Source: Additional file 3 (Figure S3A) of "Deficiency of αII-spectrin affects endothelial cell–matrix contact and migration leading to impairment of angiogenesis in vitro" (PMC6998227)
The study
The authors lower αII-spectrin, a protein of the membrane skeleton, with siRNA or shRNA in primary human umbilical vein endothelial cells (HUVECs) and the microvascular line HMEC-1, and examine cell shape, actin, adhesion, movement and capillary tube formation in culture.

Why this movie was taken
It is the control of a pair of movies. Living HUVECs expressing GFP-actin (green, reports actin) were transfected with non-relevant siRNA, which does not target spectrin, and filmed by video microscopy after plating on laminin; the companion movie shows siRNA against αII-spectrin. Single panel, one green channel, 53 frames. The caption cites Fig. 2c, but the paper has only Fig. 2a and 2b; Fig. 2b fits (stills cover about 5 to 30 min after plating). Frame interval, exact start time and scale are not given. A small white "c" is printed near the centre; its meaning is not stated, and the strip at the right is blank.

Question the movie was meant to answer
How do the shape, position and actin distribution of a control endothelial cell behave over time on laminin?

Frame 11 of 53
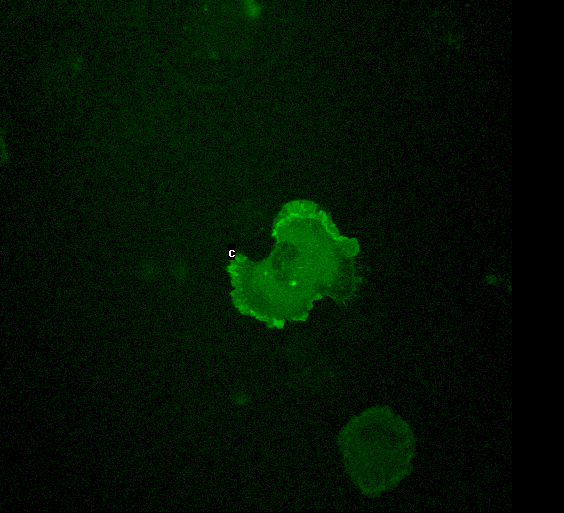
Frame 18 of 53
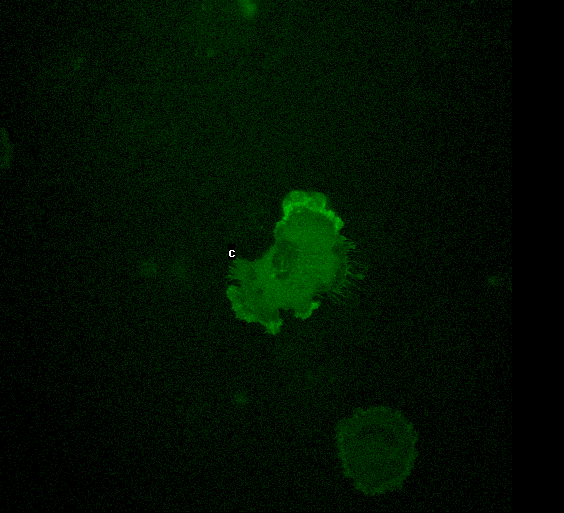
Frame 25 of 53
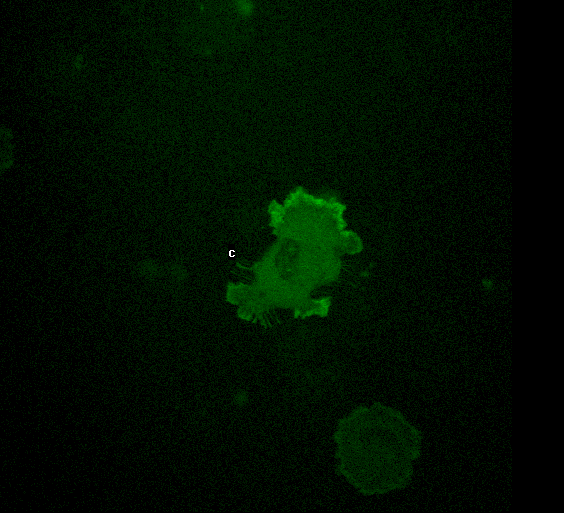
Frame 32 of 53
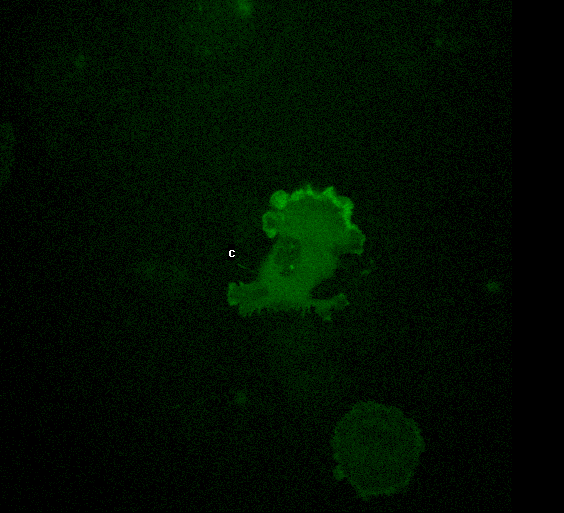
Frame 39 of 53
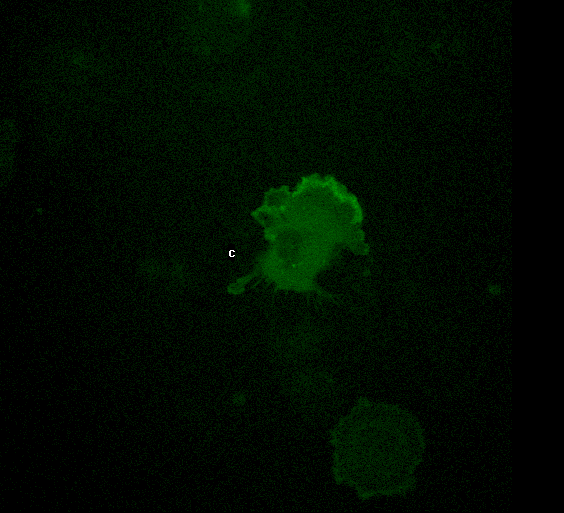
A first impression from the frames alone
The front may protrude and collapse in a rhythm of roughly six frames. Seen: smooth new sheets stand beyond the bright actin band near frames 11, 17, 30, 36, 41 and 47, and between most of them the sheet becomes a jagged ruffle (12, 20-23, 32-33, 38, 42-44). A partial corner sheet near 24 would fill the long gap. Known: other spreading cells show periodic lamellipodial contraction and excitable actin cycles. Inference: one fairly fixed delay, such as adhesion maturation, actin flow through the sheet or a Rac/Rho feedback, times the front even while the cell changes from multilobed to polarised. The sheets skip some frames, so the period is only approximate.

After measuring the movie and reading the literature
Cell front renews in patches, without proven clock
In the one control blood-vessel cell filmed while spreading, the front repeatedly pushes out thin sheets that crumple back, but the sheets come in local patches and the suggested six-frame rhythm could not be told apart from chance.

No second control spreading movie exists, and the tests for a period came out negative but with limited power. The claim therefore covers one cell.

In that cell, spreading on laminin, the outline narrows from several lobes to one upward-facing front. There a thin, smooth actin sheet repeatedly appears beyond a bright band and then becomes a jagged ruffle. This is real: sheets at frames 9-11, 14, 17-18, 40-41 and 47-48, jagged states at 12-13, 19 and 43-45. Repeated frames and vertical drift do not explain it.

The rhythm is the weak part. The reader's list omits a sheet at 14, three frames after that of 11, and sheets on one shoulder. Its intervals look regular only after the guessed sheet at 24 is added (CV 0.11 rather than 0.45). Tracked along fixed rays, the sector-mean velocity has a modest autocorrelation of 0.26-0.29 at lag 6 and a spectral bump near 6.2-6.5 frames, present in both halves. Because the lag was chosen from these frames, other lags must be allowed: p becomes 0.08-0.11 against shuffling for net edge signals and at least 0.22 against autocorrelated noise. Single rays do not carry it: lag 6 is positive in 11 of 24, 2 of 24 pass the any-lag test, and intervals are as variable as in shuffled walks (CV 0.51 versus 0.47). Eight of 73 peak-picking settings fall below 0.05.

Nor is one timer for the whole front supported. Adjacent sectors move together (3 of 3 comparisons), separated left and right sectors do not (r 0.12, p 0.88). A shared 3 px rhythm would have been found in 95-98% of runs, but a 2 px one in only about 40%. A strict 2 px oscillation of the mean would be found in 90%, a jittered one in 43%. A small or loose rhythm thus remains possible.

I first read the band behind the sheets as advancing more steadily than the edge. That failed retesting (11 of 24 rays) and is withdrawn. Cause is untested: there is no adhesion, flow or myosin marker.

The paper calls these lamellipodia highly dynamic and shows four stills of this cell, with no cycle or period found. The stills suggest about 29 s per frame, so minute-scale cycles, known in spreading fibroblasts (PMC4167701), would be poorly sampled. This is ordinary protrusion and ruffling plus an unproven period; faster imaging of several control cells would settle it.

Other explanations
1. A loose, real rhythm of about 6 frames (about 3 min if frames are evenly spaced over the 5-30 min stills; inferred): about 18%. For: lag-6 0.26-0.29, bump near 6.2-6.5 frames, jittery rhythms usually missed. Against: corrected p>0.05, no lag-12 peak, 11 of 24 rays positive at lag 6, i.e. chance.
2. One fixed delay timing the whole front: about 5%. Against: left-right correlation 0.12; a shared 3 px rhythm would be found in 95-98% of runs, but a 2 px one in only about 40%, so only a large shared rhythm is disfavoured. The mechanism itself is untested.
3. Faster cycles undersampled (fibroblasts: protrusion 38 s, retraction 28 s; PMC4167701), as a contributor rather than an exclusive alternative: about 20%. Sheets vanish and reappear within 2 frames (12-14). Cannot be tested at this interval.
4. Imaging artefact making the sheets: under 3%.

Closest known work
Nearest: PMC4167701 (passages opened): cyclic lamellipodial protrusion and retraction in spreading fibroblasts on fibronectin, 38±30 s and 28±21 s, suppressed by MLCK inhibition. Same: repeated variable protrusion and collapse during early spreading. Differs: fibroblasts, fibronectin, 5 s frames (given for the ML-7 series), markers. Left as new: only the cell type and laminin, in one cell, with no proven period.
PMC3914813 (passages opened): excitable-actin model of transient lamellipodia, irregular or near-regular repeats, period about 12 min for the data it reproduces.
PMC6119192 (passages opened): endothelial junction-based lamellipodia in zebrafish, median duration 6 min, tested by autocorrelation; cites HUVEC junction lamellipodia at similar intervals. Differs: cell-cell junctions, in vivo.
PMC8942371 (passages opened): Rac1/RhoA in local protrusion-retraction cycles, fibrosarcoma; cites Giannone et al. 2004, which was not opened.
PMC7815704, PMC7380942: search results only.

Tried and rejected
My own claim that the actin band advances more steadily than the edge is withdrawn: the sector median favoured it (equal 19.0 px thirds), but the band is steadier in only 11 of 24 rays, the bootstrap intervals include zero (-0.15 to 0.93 px; -0.36 to 0.43), and the retest on slightly different rays gave thirds of 18.0, 18.0 and 13.2 px.
First radial tracking used a centre too near the front; the second failed when the edge passed its limit; the third crashed and was repaired. An apparent 3-frame sawtooth gave no lag-3 peak (0.08). Edge-to-band width as a sheet detector gave irregular peaks (CV 0.40), and band intensity was weakly related to width (|r|<=0.30).

